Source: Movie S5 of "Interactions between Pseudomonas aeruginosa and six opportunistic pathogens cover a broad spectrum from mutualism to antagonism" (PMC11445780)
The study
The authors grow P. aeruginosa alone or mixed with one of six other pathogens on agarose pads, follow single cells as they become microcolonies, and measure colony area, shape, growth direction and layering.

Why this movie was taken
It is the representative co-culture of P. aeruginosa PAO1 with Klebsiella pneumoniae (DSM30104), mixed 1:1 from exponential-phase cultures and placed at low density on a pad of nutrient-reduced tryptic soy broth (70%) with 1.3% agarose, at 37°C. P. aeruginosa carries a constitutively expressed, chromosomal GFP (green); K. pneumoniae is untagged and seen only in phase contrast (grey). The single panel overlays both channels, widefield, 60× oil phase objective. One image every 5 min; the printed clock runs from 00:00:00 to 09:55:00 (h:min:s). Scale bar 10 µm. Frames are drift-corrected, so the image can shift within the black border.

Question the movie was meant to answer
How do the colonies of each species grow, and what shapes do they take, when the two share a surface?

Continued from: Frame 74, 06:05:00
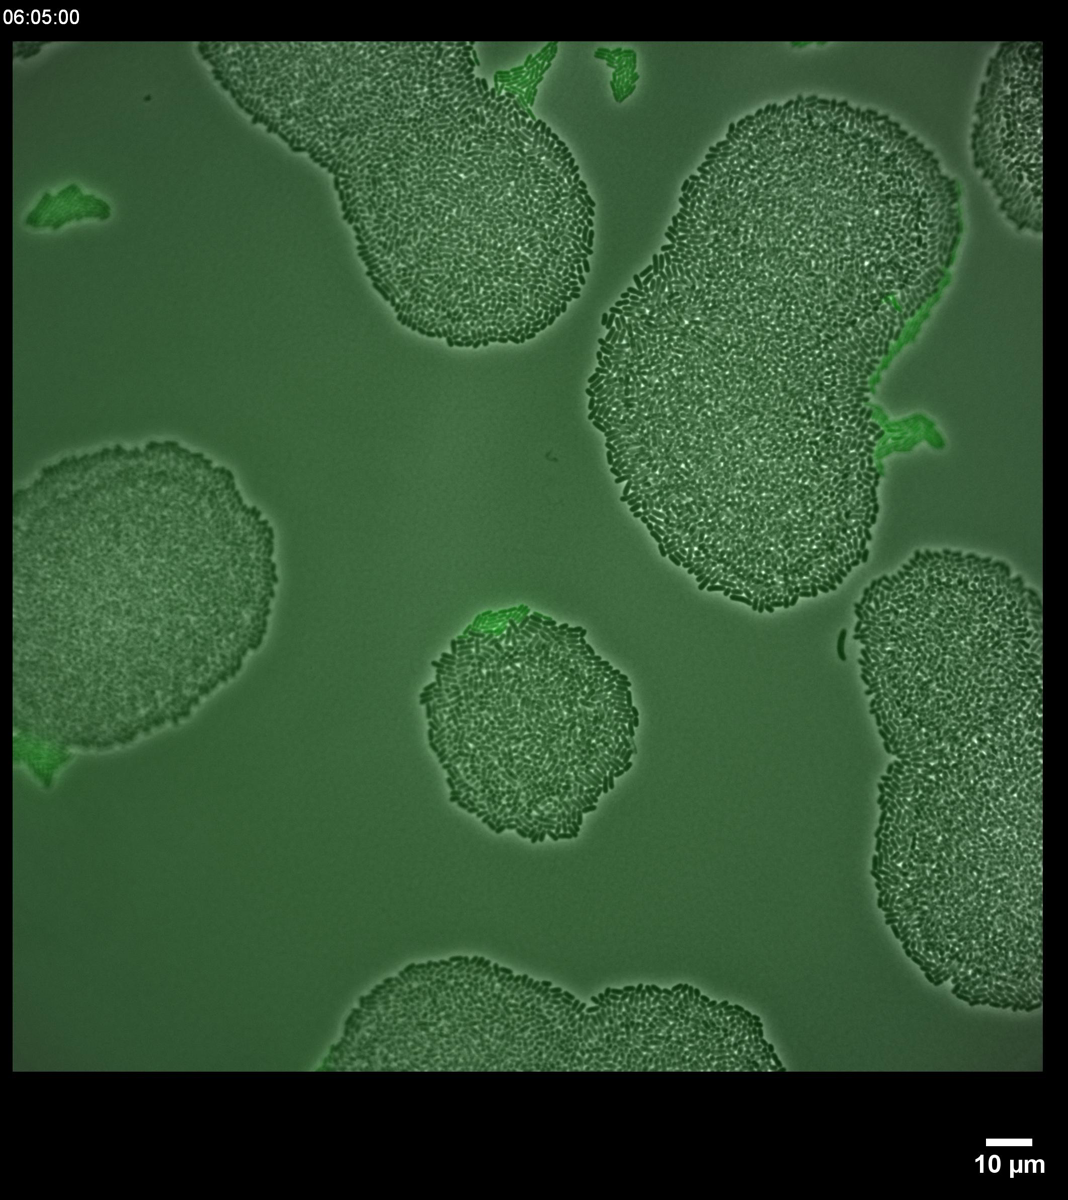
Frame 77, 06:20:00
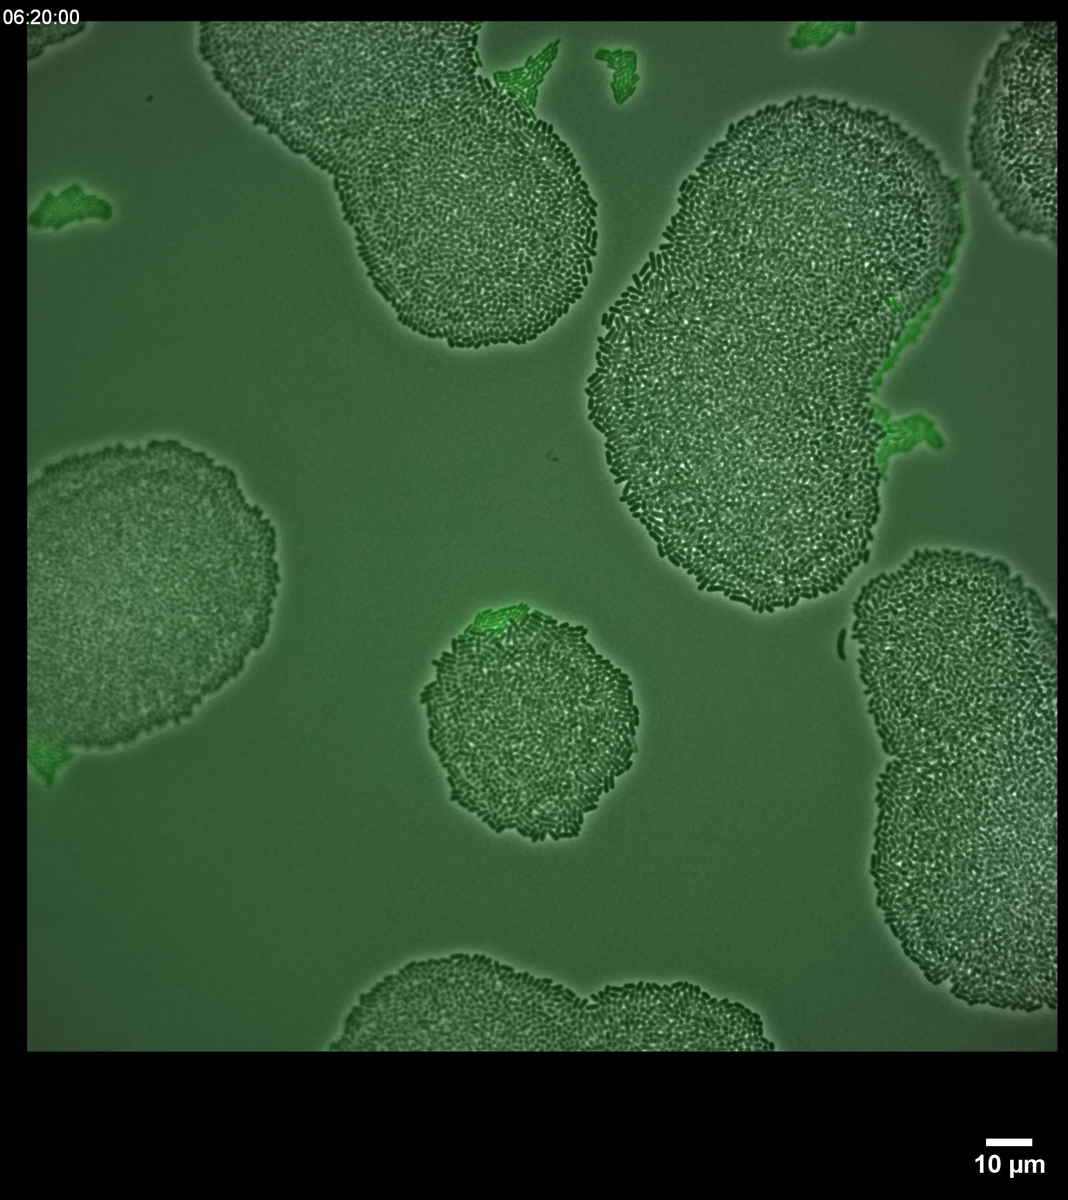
Neither species changed much in these 15 minutes. The central *K. pneumoniae* colony widens by only about 0.4% once the field's slight continuing contraction is removed, and its edge cells and margin notches stay in place, so its cells are elongating too little to push neighbours into those gaps. Growth has not ceased completely, because the large colony's front still edges forward in the bay.

There the pressed *P. aeruginosa* strip and the kinked group nearly hold their shapes, and the gap between them narrows only slightly, to about 1.5 µm. Because *P. aeruginosa* deforms little when *Klebsiella* barely advances, its earlier remodelling still looks passive. The enclosed GFP-positive remnant persists inside the large colony. Free *P. aeruginosa* groups do not enlarge or disperse, despite open pad around them, which still fits a shared growth limitation. The curved cell remains inert.

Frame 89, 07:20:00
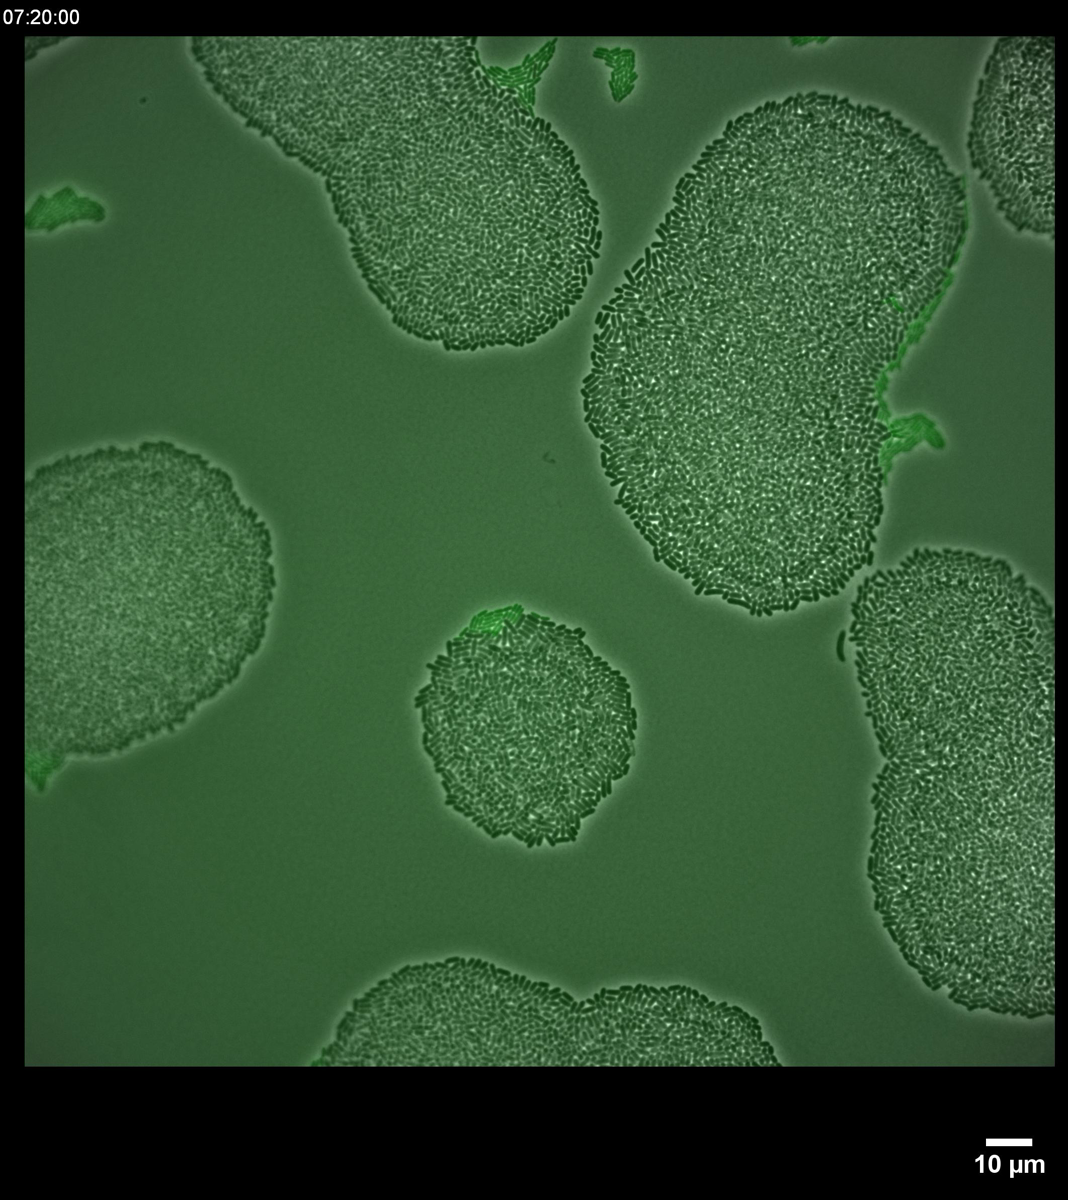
*K. pneumoniae* is still adding a little biomass, and the growth shows most clearly where it pushes against *P. aeruginosa*. Landmarks on the open pad have spread by about 1% in one sudden step near 07:00, together with every colony, so that step is optical and not growth. After removing it, the central colony gains less than 1% in diameter over the hour, implying a doubling time of a day or more.

The large *Klebsiella* colony gains about 2% across its concave side. Its front carries the *P. aeruginosa* strip onto the splayed base of the kinked group, so by about 06:40 the two former groups touch and form one thin *P. aeruginosa* line along the *Klebsiella* margin. *Klebsiella* rods also wedge into the kinked group, parting its base into two branches. The group's tip stays put and its exposed part shortens by less than 1 µm, consistent with passive compression.

Free *P. aeruginosa* groups neither enlarge nor disperse. Their GFP is slightly dimmer than an hour earlier but their outlines are intact, which fits continued arrest, though softer focus could contribute. The enclosed remnant persists.

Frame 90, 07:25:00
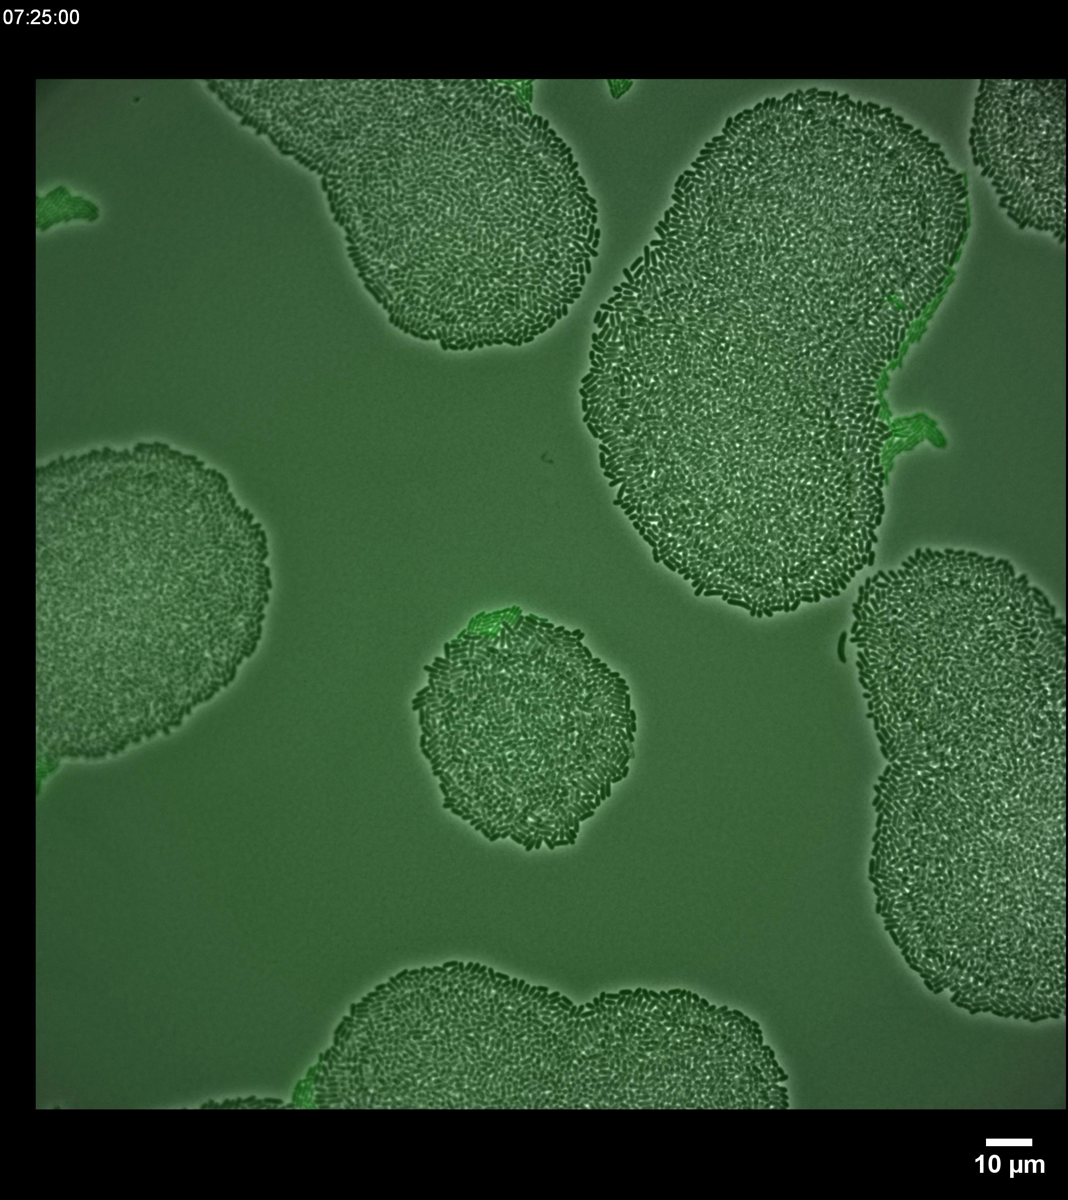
Neither species grew or rearranged measurably in these five minutes. The *K. pneumoniae* central colony appears about 0.8% wider, but the distances between separate colonies, and from specks on the open pad to the inert curved cell, stretch by the same fraction. That points to the imaging scale, probably with a focus change, because dividing cells could not enlarge empty agarose.

At the contacts, *P. aeruginosa* holds its place. The cap and the kinked group with its parted base keep their shapes, the strip stays joined to that group along the *Klebsiella* front, and the enclosed GFP-positive remnant persists. Drift brings the *P. aeruginosa* caught between two lower *Klebsiella* colonies back into view, still GFP-positive, so it has been neither fully overridden nor expelled. All this fits continued near-stationary growth.

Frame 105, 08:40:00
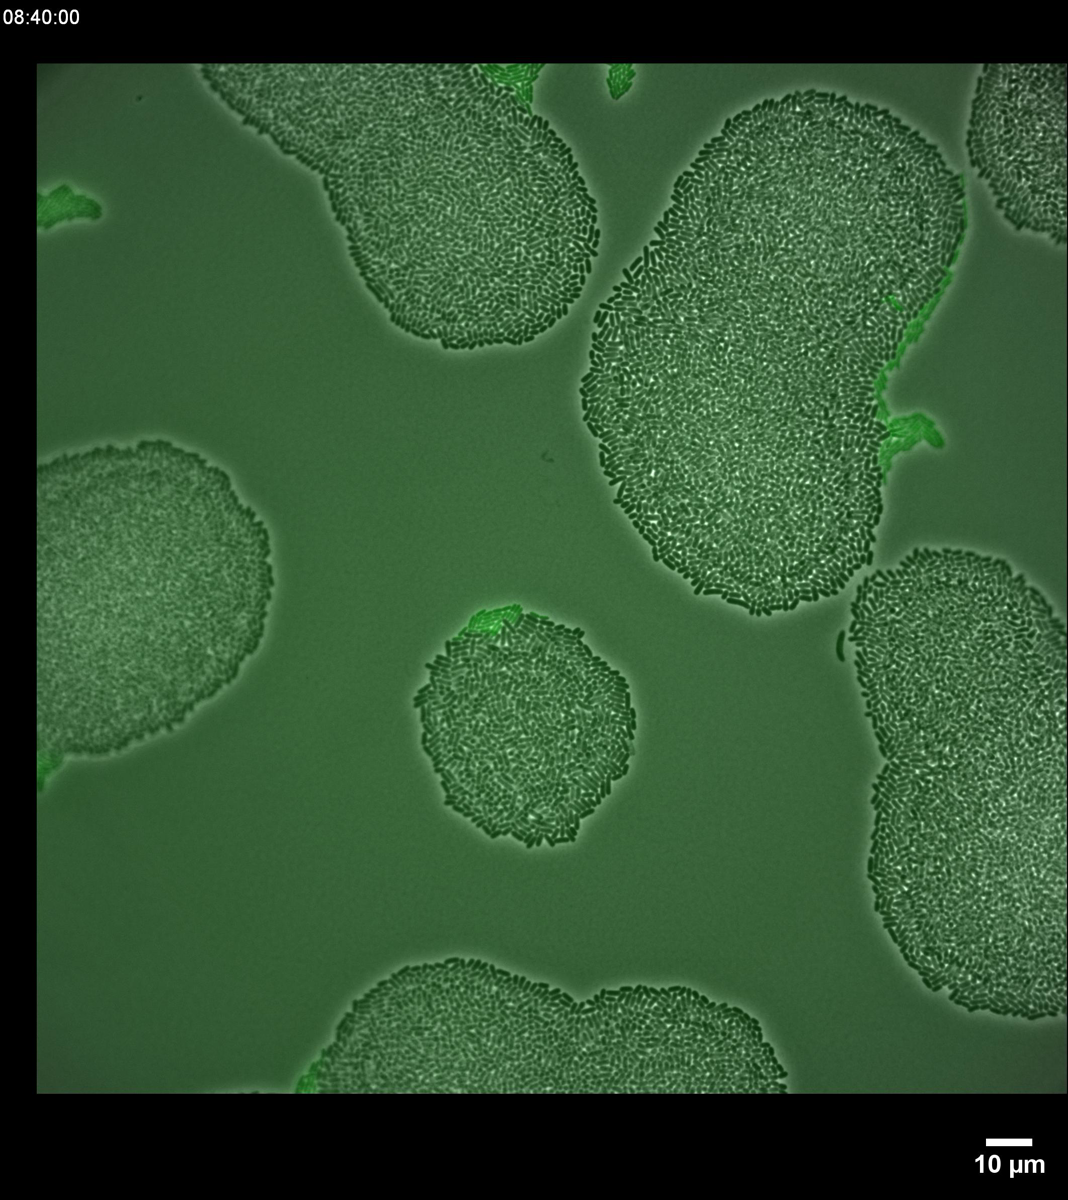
*K. pneumoniae* has now all but stopped growing, joining *P. aeruginosa* in stationary phase. Over 75 min the central *Klebsiella* colony gains no more than about 0.1% in diameter beyond a roughly 0.5% contraction of the whole field, so its doubling time must exceed a day. The bay of the large colony, the most sensitive gauge of residual growth, has stopped filling, and the joined line of *P. aeruginosa* there keeps its shape. Margin notches and protruding edge cells also persist, as expected if few cells are elongating. *P. aeruginosa* stops deforming when *Klebsiella* stops pushing, again favouring passive remodelling.

One thing does change: after hours of dimming, *P. aeruginosa* GFP brightens again by about 20–30%, in the cap, the kinked group and the enclosed remnant alike. If oxygen had been scarce, falling demand as *Klebsiella* stops could let it return and immature GFP mature. Sharper focus explains part of the rise, so the cause is unproven, but a rise at least argues against continuing loss of cell contents. Groups do not enlarge, so no regrowth follows.

Open pad remains, so depletion or accumulated inhibitors still explain the arrest better than lack of space.

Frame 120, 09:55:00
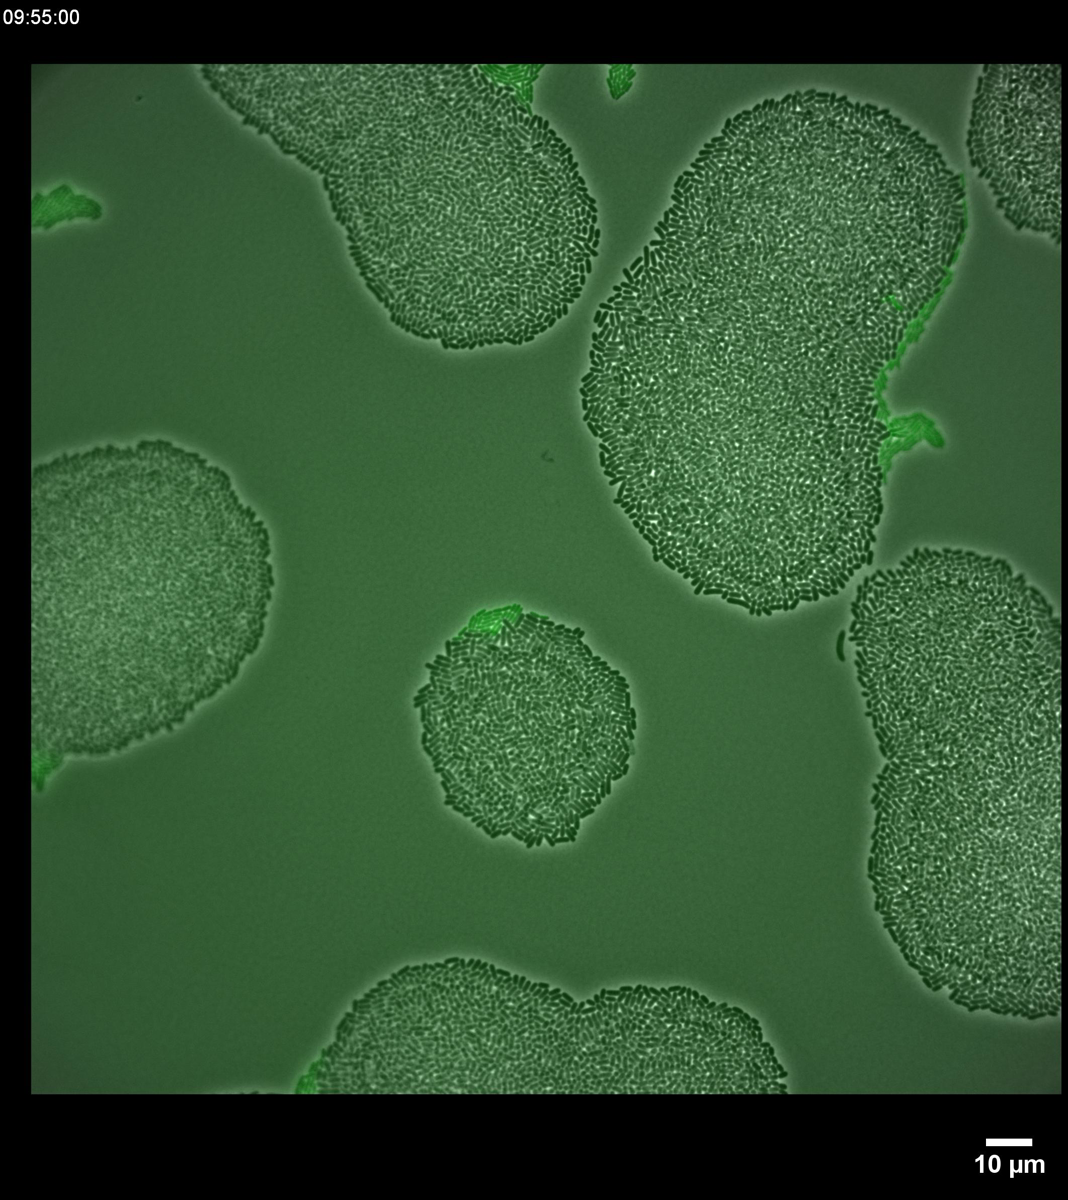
Both species remain in stationary phase: over these last 75 min *K. pneumoniae* colonies neither widen nor fill their notches, and single edge cells keep their places. The *P. aeruginosa* cap, the strip and the kinked group it has joined are equally still. With no growth pressure from *Klebsiella*, deformation has ceased, again pointing to passive remodelling. GFP rises slightly further and then levels off from about 09:00, which fits retained, intact cells but does not prove viability.

The final layout preserves the early growth gap. *Klebsiella* forms broad, rounded or fused colonies, with crisp rods near the rim and short, overlapping or tilted cells inside. *P. aeruginosa* persists as small groups, compressed into caps and strips wherever *Klebsiella* reached them, plus a few cells enclosed within one colony. Open pad remains, so exhausted nutrients, oxygen limitation or accumulated inhibitors probably stopped growth; monocultures are needed to tell whether *Klebsiella* caused the early *P. aeruginosa* stall.

The layering limits what colony area means: interior *Klebsiella* cells are hidden or tilted, so the final area underestimates its lead in cell number.

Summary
*K. pneumoniae* and *P. aeruginosa* grow from scattered founders on a shared surface, and the faster grower's expansion reshapes the slower. By 01:15, *Klebsiella* doubles about every 22–25 min and *P. aeruginosa* every 32–37 min. *Klebsiella*'s short rods form rounded rafts, while *P. aeruginosa*'s slender rods mostly align into spindles. At about 01:45 *P. aeruginosa* stops growing abruptly across the field, touched or not, and its GFP starts to fade. *Klebsiella* keeps doubling at nearly full speed until about 02:10, when rods begin to stack in its colony centres and area growth slows. From about 01:30, expanding *Klebsiella* presses *P. aeruginosa* into caps and strips; *Klebsiella* colonies that meet each other fuse. By 03:45 an untouched *P. aeruginosa* group has expanded roughly tenfold, against more than a hundredfold for the central *Klebsiella* colony. *Klebsiella* then creeps on until about 07:00, filling a bay, squashing a kinked *P. aeruginosa* group and pushing a strip onto it. By 08:40 both species have stopped, and the layout holds to 09:55. Because free space remains, depletion of a shared resource such as oxygen, or accumulated inhibitors, probably caused the arrest. GFP partly recovers after about 07:25, so widespread lysis is unlikely, but viability is untested.

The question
The movie answers the shape question clearly and the growth question partly. *Klebsiella* makes large, rounded colonies that fuse into lobed masses and stack inside. *P. aeruginosa* makes small, elongated groups that become caps, strips or splayed wedges at *Klebsiella* margins, with almost no mixing. Frames from 01:35 to 01:55 show the *P. aeruginosa* stall, 02:00 to 02:30 the start of stacking, 03:45 to 07:00 the late compression, and 09:55 the final arrest. The movie cannot say whether *Klebsiella* slows *P. aeruginosa*, because there is no monoculture here. The companion movies show partner-dependent timing: *P. aeruginosa* keeps growing until about 03:00–03:30 beside *S. aureus* or *E. faecium*, but only to about 02:10 beside *E. coli*, with GFP peaking close to each slowdown. Starting densities differ among these fields, so this suggests total biomass as well as partner identity. One field also contains few colonies, several cut off by its edge. Widefield images show that layering begins but not how many layers form.

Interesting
1. *P. aeruginosa* groups stall together, within about ten minutes, while still small and while *Klebsiella* still grows fast. *Klebsiella* may deplete oxygen or iron, acidify the pad or release an inhibitor. The fading and later partial recovery of GFP fit oxygen loss and return, but focus, bleaching and pH could contribute. I am confident of the stall, not its cause. Monocultures at matched density, an oxygen sensor, added nitrate or iron, and *Klebsiella*-conditioned pads would test this.

2. *P. aeruginosa* deforms while *Klebsiella* advances and stops when it stops, which suggests passive displacement that usually leaves it facing open pad. A few GFP-positive cells cut off inside a colony by 05:20 are the exception. I am fairly confident. Growth-arrested *P. aeruginosa*, pili mutants and three-dimensional imaging would separate pushing, motility and burial.

3. *Klebsiella* starts to stack at colony centres at about 02:00–02:15, when colonies are 20–25 µm across, and the stacked zone then spreads outward. I am confident of the onset, less so of whether later interior cells stand upright, lie in several layers or have simply shortened. Some rim rods also look longer during the late creep. Confocal imaging of membrane-stained or tagged *Klebsiella*, at several agarose stiffnesses, would test whether growth pressure sets the transition.

